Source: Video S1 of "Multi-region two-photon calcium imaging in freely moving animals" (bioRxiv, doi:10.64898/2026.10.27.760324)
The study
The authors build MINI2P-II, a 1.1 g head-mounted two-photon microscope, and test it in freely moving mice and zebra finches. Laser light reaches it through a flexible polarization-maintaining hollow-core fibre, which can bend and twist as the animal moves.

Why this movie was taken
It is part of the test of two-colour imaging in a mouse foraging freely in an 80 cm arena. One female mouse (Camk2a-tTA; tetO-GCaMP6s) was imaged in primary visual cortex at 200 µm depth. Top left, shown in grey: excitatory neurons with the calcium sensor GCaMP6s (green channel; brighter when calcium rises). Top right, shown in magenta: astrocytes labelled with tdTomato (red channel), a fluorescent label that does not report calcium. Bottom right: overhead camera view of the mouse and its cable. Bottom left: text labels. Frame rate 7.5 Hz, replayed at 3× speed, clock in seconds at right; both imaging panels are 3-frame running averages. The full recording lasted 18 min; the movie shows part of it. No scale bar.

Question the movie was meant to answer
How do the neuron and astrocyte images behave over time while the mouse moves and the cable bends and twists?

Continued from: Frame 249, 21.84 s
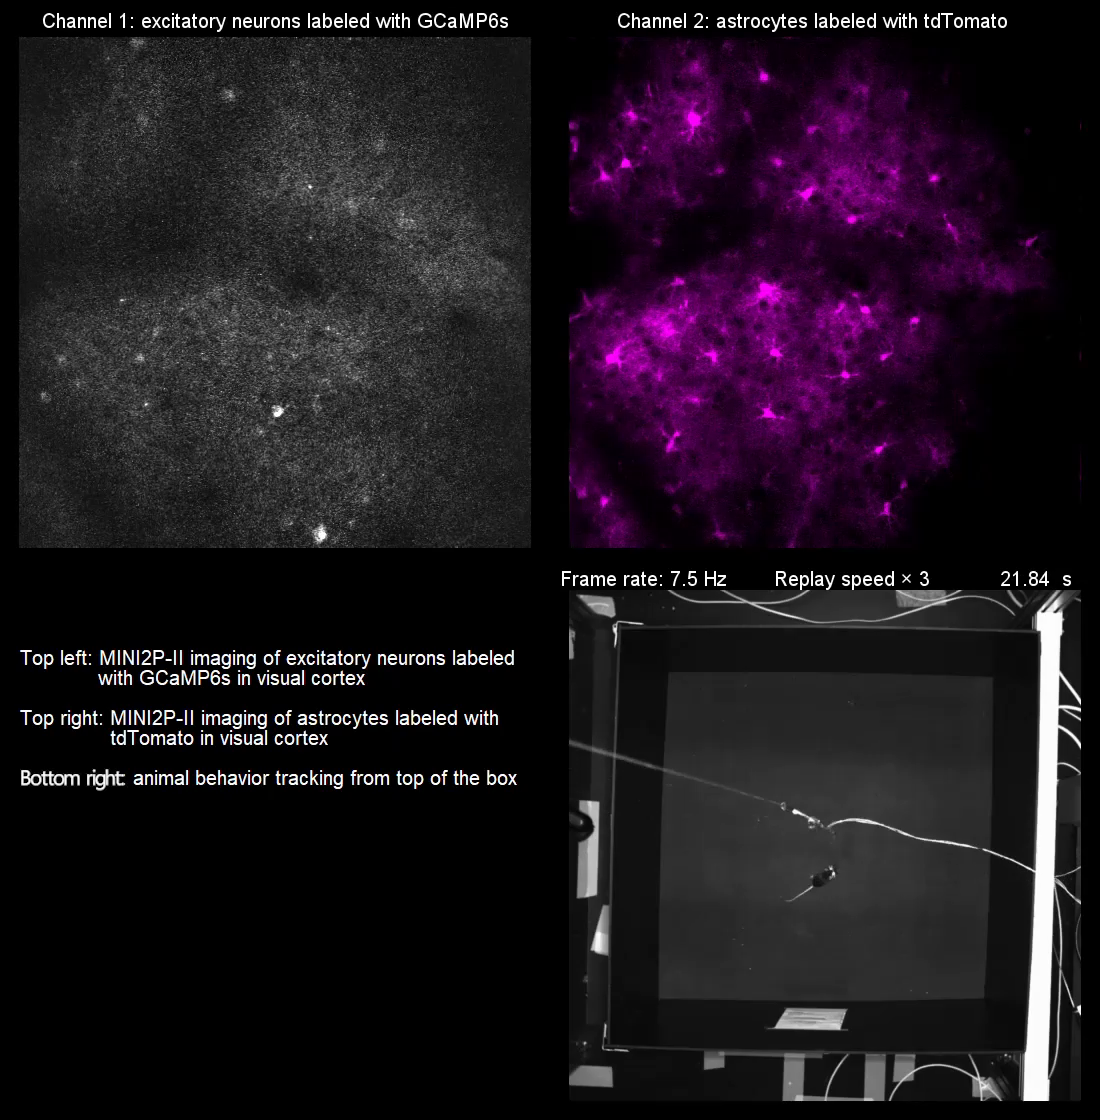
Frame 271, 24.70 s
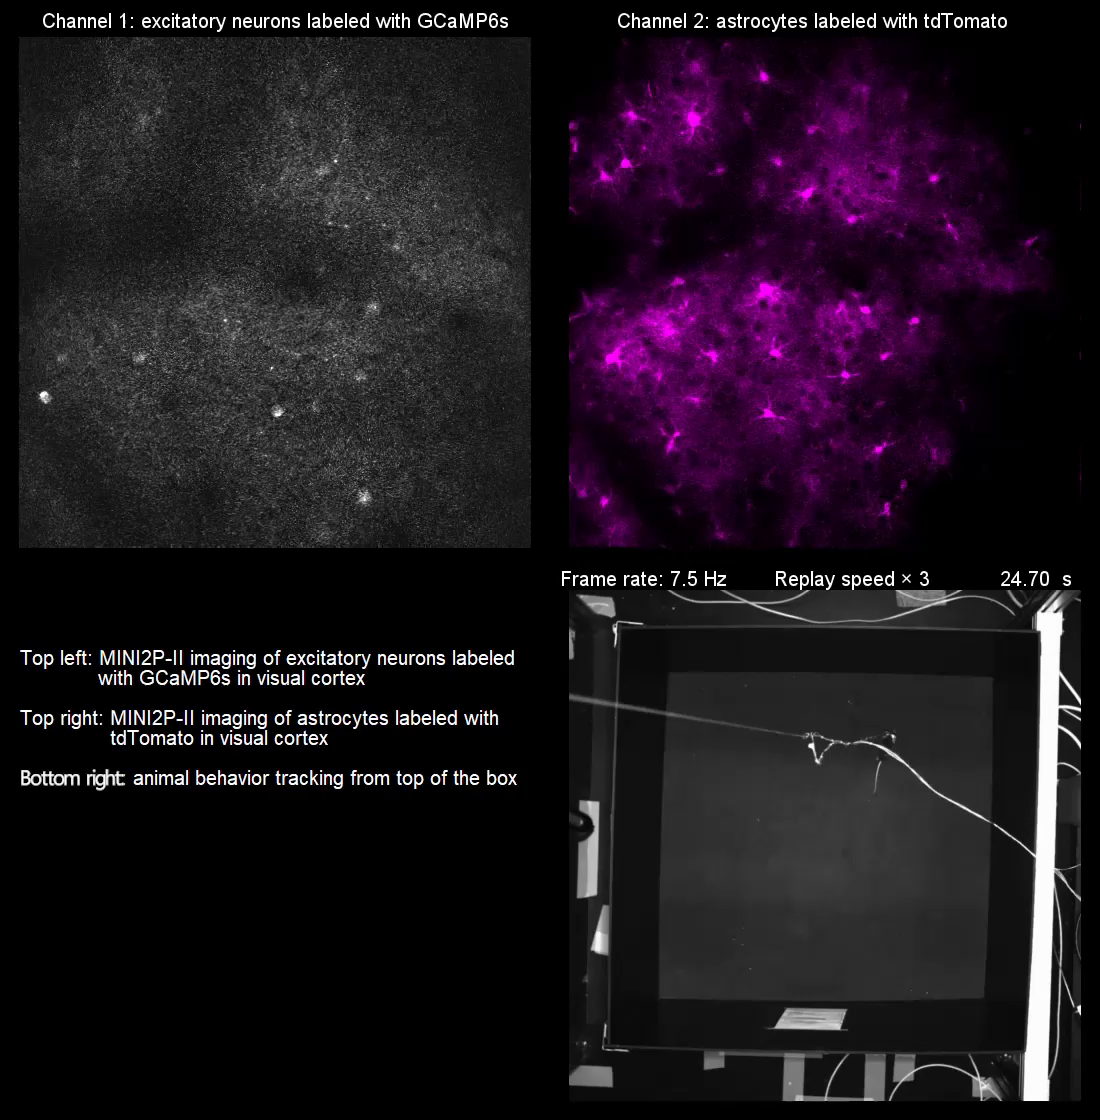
The excitatory population hands over again while the recurring soma just below centre stays lit throughout. GCaMP6s decay from one short burst is unlikely to hold it up for about three seconds, so it probably keeps firing. The lower-edge neuron peaks near 22.1 s, falls below half by about 23.3 s and is lost by about 24.4 s, a decay of the length expected from calcium clearance and slow GCaMP6s after firing stops. By 22.36 s, a left-side neuron and one in the upper field have brightened together; they peak near 23 s and are roughly half as bright by 24.70 s. An upper-right spot flashes for about a second around 23.5 s. From about 23.6 s, the far-left neuron, faint at 21.84 s, rises to become the brightest cell, and another at lower right follows from about 24.2 s.

Meanwhile the mouse passes under its cable and walks toward the far wall. Locomotion is known to raise visually driven responses of mouse V1 excitatory cells (PMC5030095), but here some cells rise as others fall during the same walk, so a uniform gain increase cannot be the whole explanation. The astrocytes stay in place with steady brightness as the cable re-bends, so the staggered changes are neuronal.

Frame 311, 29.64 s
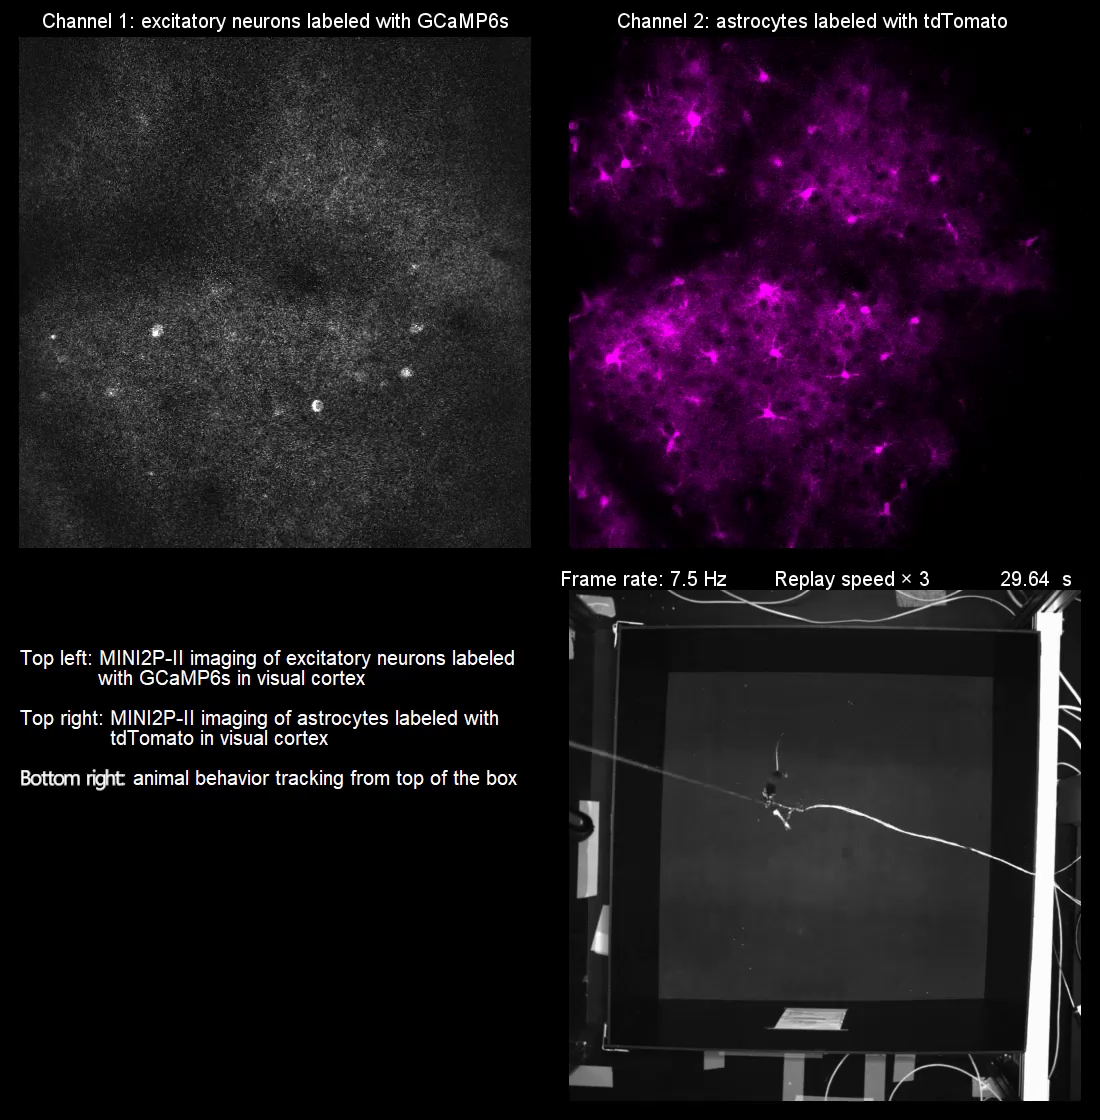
The excitatory population replaces nearly its whole active set as the mouse reverses direction. The far-left neuron dims steadily over about three to four seconds, while the lower-right and recurring below-centre neurons fade unevenly, the former still bright at 26.8 s and the latter re-brightening near 27.4 s. This suggests that firing tapers off at different times, with slow GCaMP6s decay added. The left-side neuron that had been fading flares again near 26.8 s for about a second. A few cells in the upper field and at upper right light up around 27.2-28 s, then largely fade by 28.73 s, probably a brief burst. Between 28.73 and 29.64 s another scattered set rises together: a different left-side soma, the crescent-shaped neuron beside the recurring cell, and two cells farther right.

The mouse faces the far wall, turns back between 27.17 and 27.95 s, and then heads toward the near wall. The upper burst accompanies the turn and the last set accompanies the return walk, so optic flow, a new view or head-motion signals could drive them, but one reversal cannot establish this. Astrocytes hold position and brightness while the cable shifts, so the exchange is not a focus or light-delivery change.

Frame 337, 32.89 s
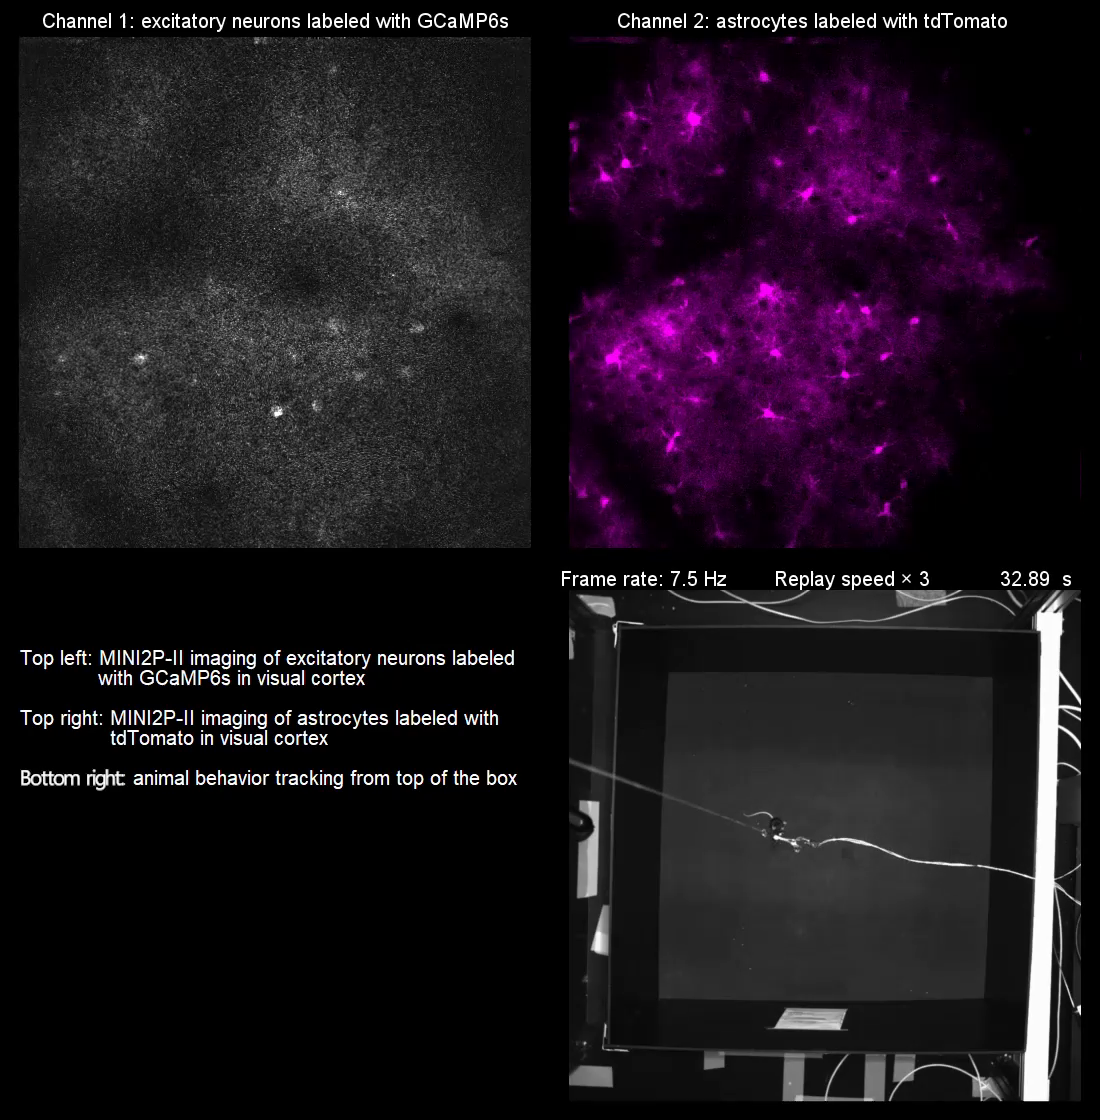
Excitatory neurons now peak one after another within a loose neighbourhood. The right-hand cell still rising at 29.64 s is brightest by 30.16 s. The familiar cell right of centre, to its left, overtakes it by about 31.0 s, and another above and further left peaks near 31.8 s. The first two are nearly gone by 32.37 s, as expected once firing stops and GCaMP6s releases calcium. The order could reflect differently tuned cells responding to a changing scene, but three irregular steps do not establish a travelling wave.

The recurring soma just below centre rejoins by 30.16 s, dips, and is brightest at the end while its right-hand neighbour dims, suggesting renewed firing. The left-side neuron of earlier bouts returns by 32.37 s. A soma below the dark vessel band, lit on and off since the start, fades out between about 31 and 32.5 s.

The mouse walks toward the near wall until about 30.8 s, turns right and then nearly stops, yet turnover continues. The edge strip left by realignment widens to about 1% of the field and the astrocyte haze dims by about 3%, so its new posture probably brings a small tissue shift or light loss. That could contribute to the vanished soma, but would not make adjacent neurons change oppositely.

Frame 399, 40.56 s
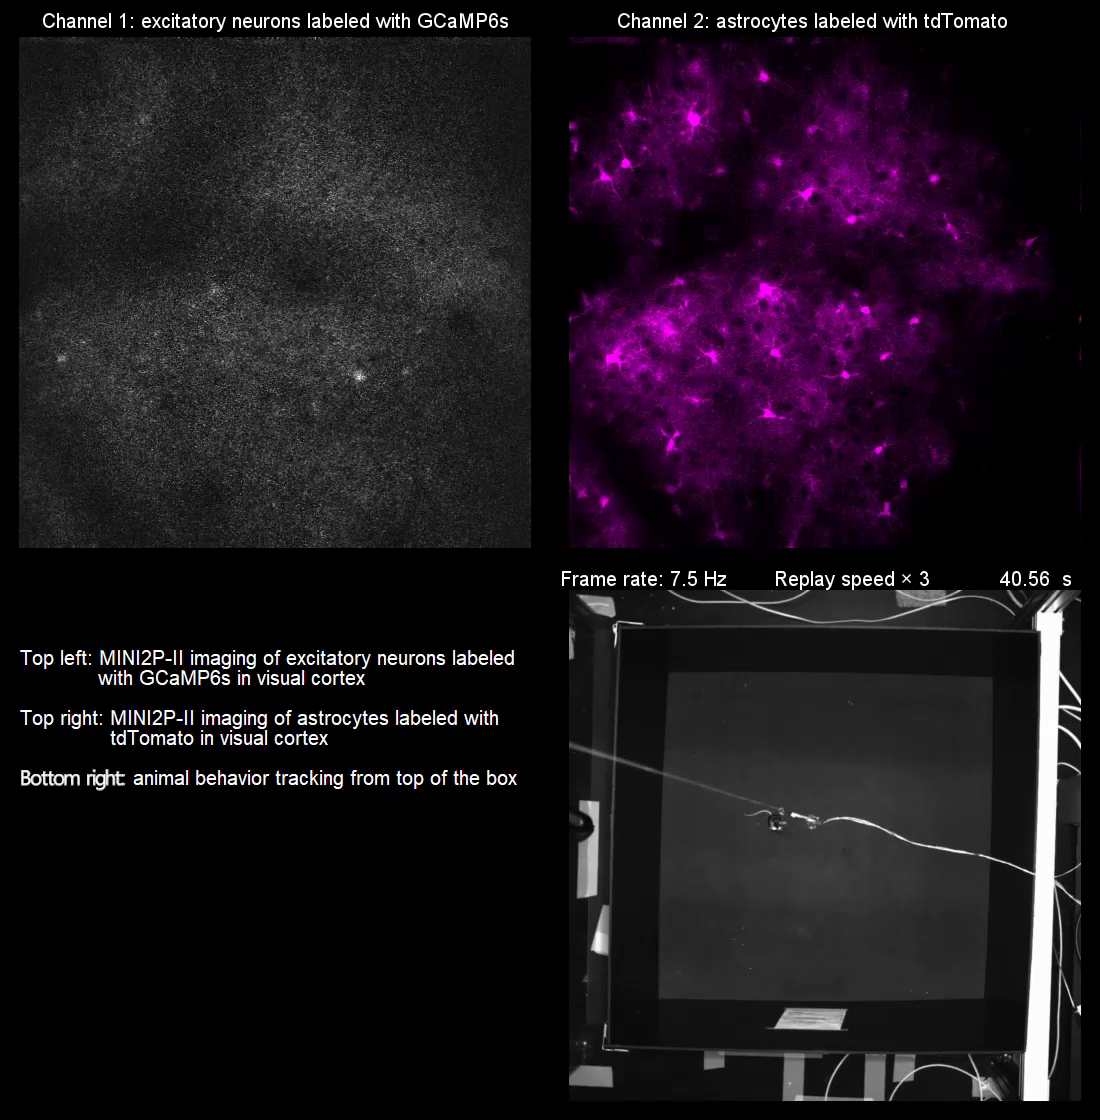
The excitatory population quietens and narrows to one dominant neuron while the mouse stays nearly in place: about two cells stand out at any moment, against about six during the earlier walking and turning. The left-side soma falls to background by 34.06 s; the recurring soma below centre tapers off and is lost by about 36.1 s. A neuron right of centre is bright from about 35.4 to 36.8 s, accompanied at first by two lower-edge cells. As it fades, the familiar cell just below it rises and is lit from about 36.9 s. It peaks near 37.4 s, dips, when a cell at the upper left of the active region briefly outshines it near 38.6 s, and peaks again near 39.8 s, so it is probably firing in repeated bouts.

The smaller active set fits weaker locomotor drive, since locomotion raises visual responses of V1 excitatory cells (PMC5030095), or a steadier view, but one pause cannot separate these. Turnover during the pause again shows that walking is not required for recruitment. Displayed astrocytes keep their places, but their haze is about 5% dimmer than before the pause and the realignment strip stays wide. A change that small is unlikely to hide two thirds of the active cells.

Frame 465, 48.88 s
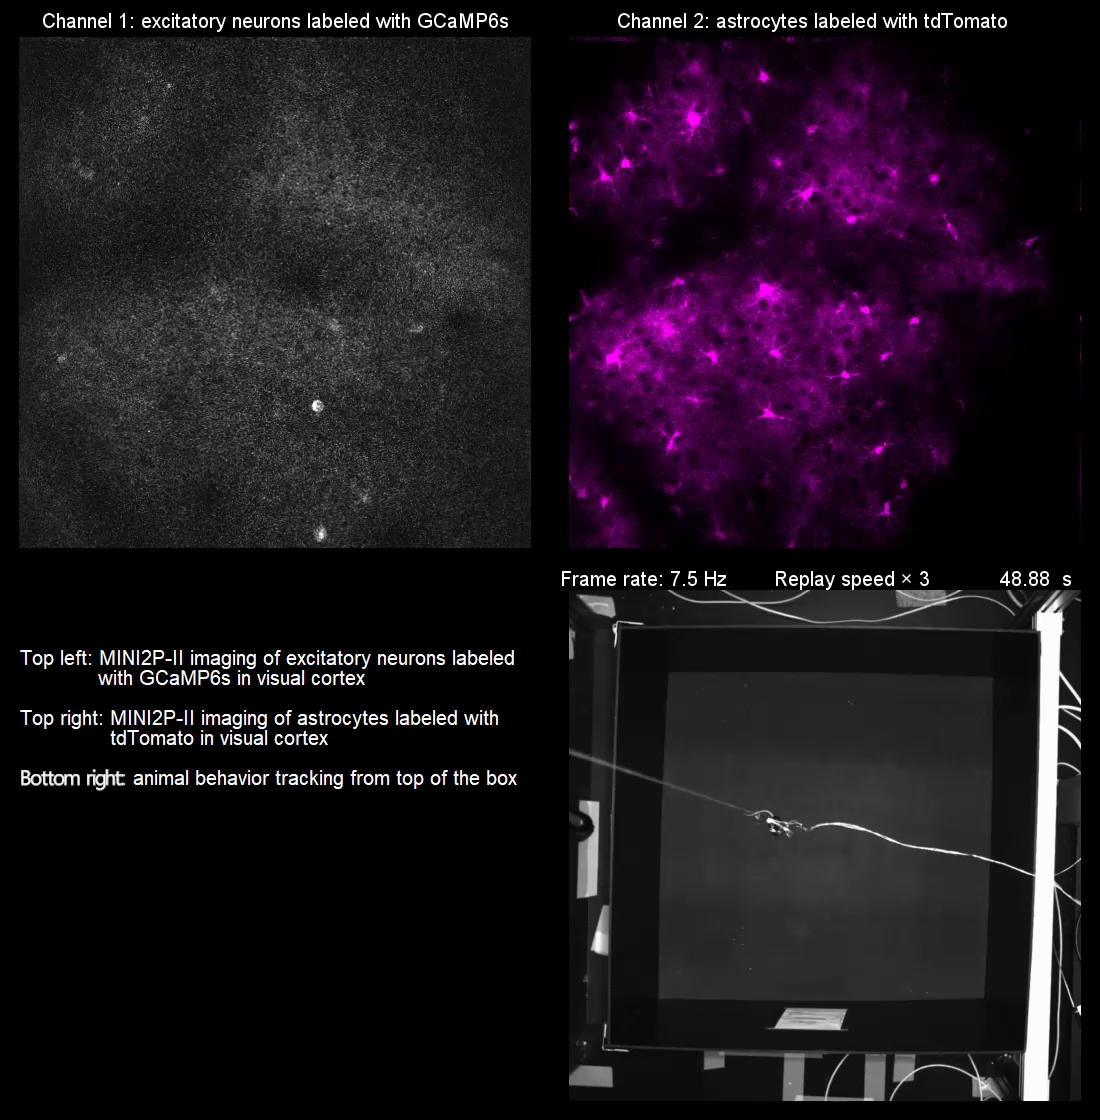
The crescent-shaped neuron begins another long bout and again becomes the dominant excitatory cell while the mouse stays nearly in place. The previous leader is almost lost at 41.99 s, when this soma, to its lower left, first shows as a faint ring. It is intensely bright by 43.29 s, falls to about half by 47.3 s and then recovers, still bright at 48.88 s. Decay after one short burst would not last over five seconds and would not reverse, so the cell is probably firing repeatedly. It looks like a filled disc at its peak, then a ring with a dark centre as it dims, as expected if GCaMP6s is largely excluded from the nucleus.

Other cells join weakly and separately. One above it, right of centre, strengthens gradually to about 48 s. A lower-edge cell flickers near 44.8 and 46.7 s, then surges from about 48 s to rival the dominant neuron, while the cell just above it and one at the right also brighten. This could reflect shared input, though one coincidence is weak evidence.

The mouse makes only small posture changes, so sustained firing does not require walking here. The astrocyte haze recovers most of its earlier loss, yet few neurons are active, which argues against dim excitation as the cause of the quiet.

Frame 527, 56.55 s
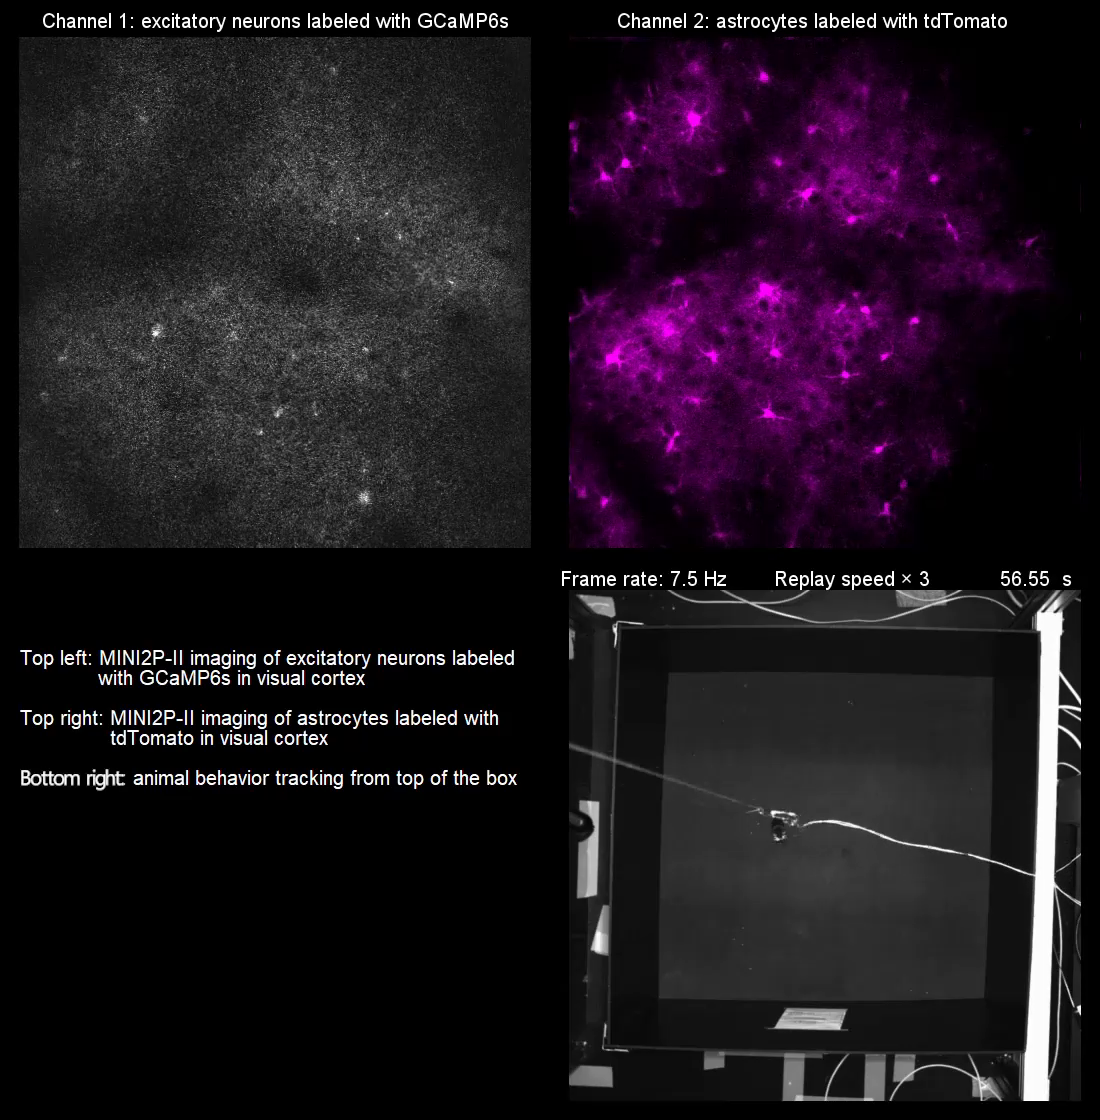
The excitatory population goes from one dominant neuron, through a lull, to a scattered group. The crescent-shaped neuron stays bright to 50.05 s, dims by 51.48 s and is lost by about 52.3 s, consistent with firing stopping and slow calcium clearance. Meanwhile the far-left cell rises and a second one below it follows, leaving these two as almost the only active somata at 52.65 s.

Recovery starts near 53.2 s, when two somata just right of centre and several small spots at upper right light up. By 53.95 s several distant neurons have joined: one at left, two below centre and the lower-right one near the lower edge, followed by one high in the field near 54.7 s. The lower cell had already flared at 49.8 s and vanished, so this is probably a new bout. The left cell dims around 55 s and is bright again near 56.2 s, suggesting renewed firing. The tiny upper-right spots are probably dendrites crossing the plane.

The mouse stays in place, but its head and body posture changes visibly from about 53.95 s, just after the first cells switch on. Head-motion signals, a shifted view or rising arousal could contribute, though this order means the visible movement did not trigger the first of them. Astrocytes hold position and nearly constant brightness, so lost focus or excitation is unlikely to explain either the lull or the recovery.

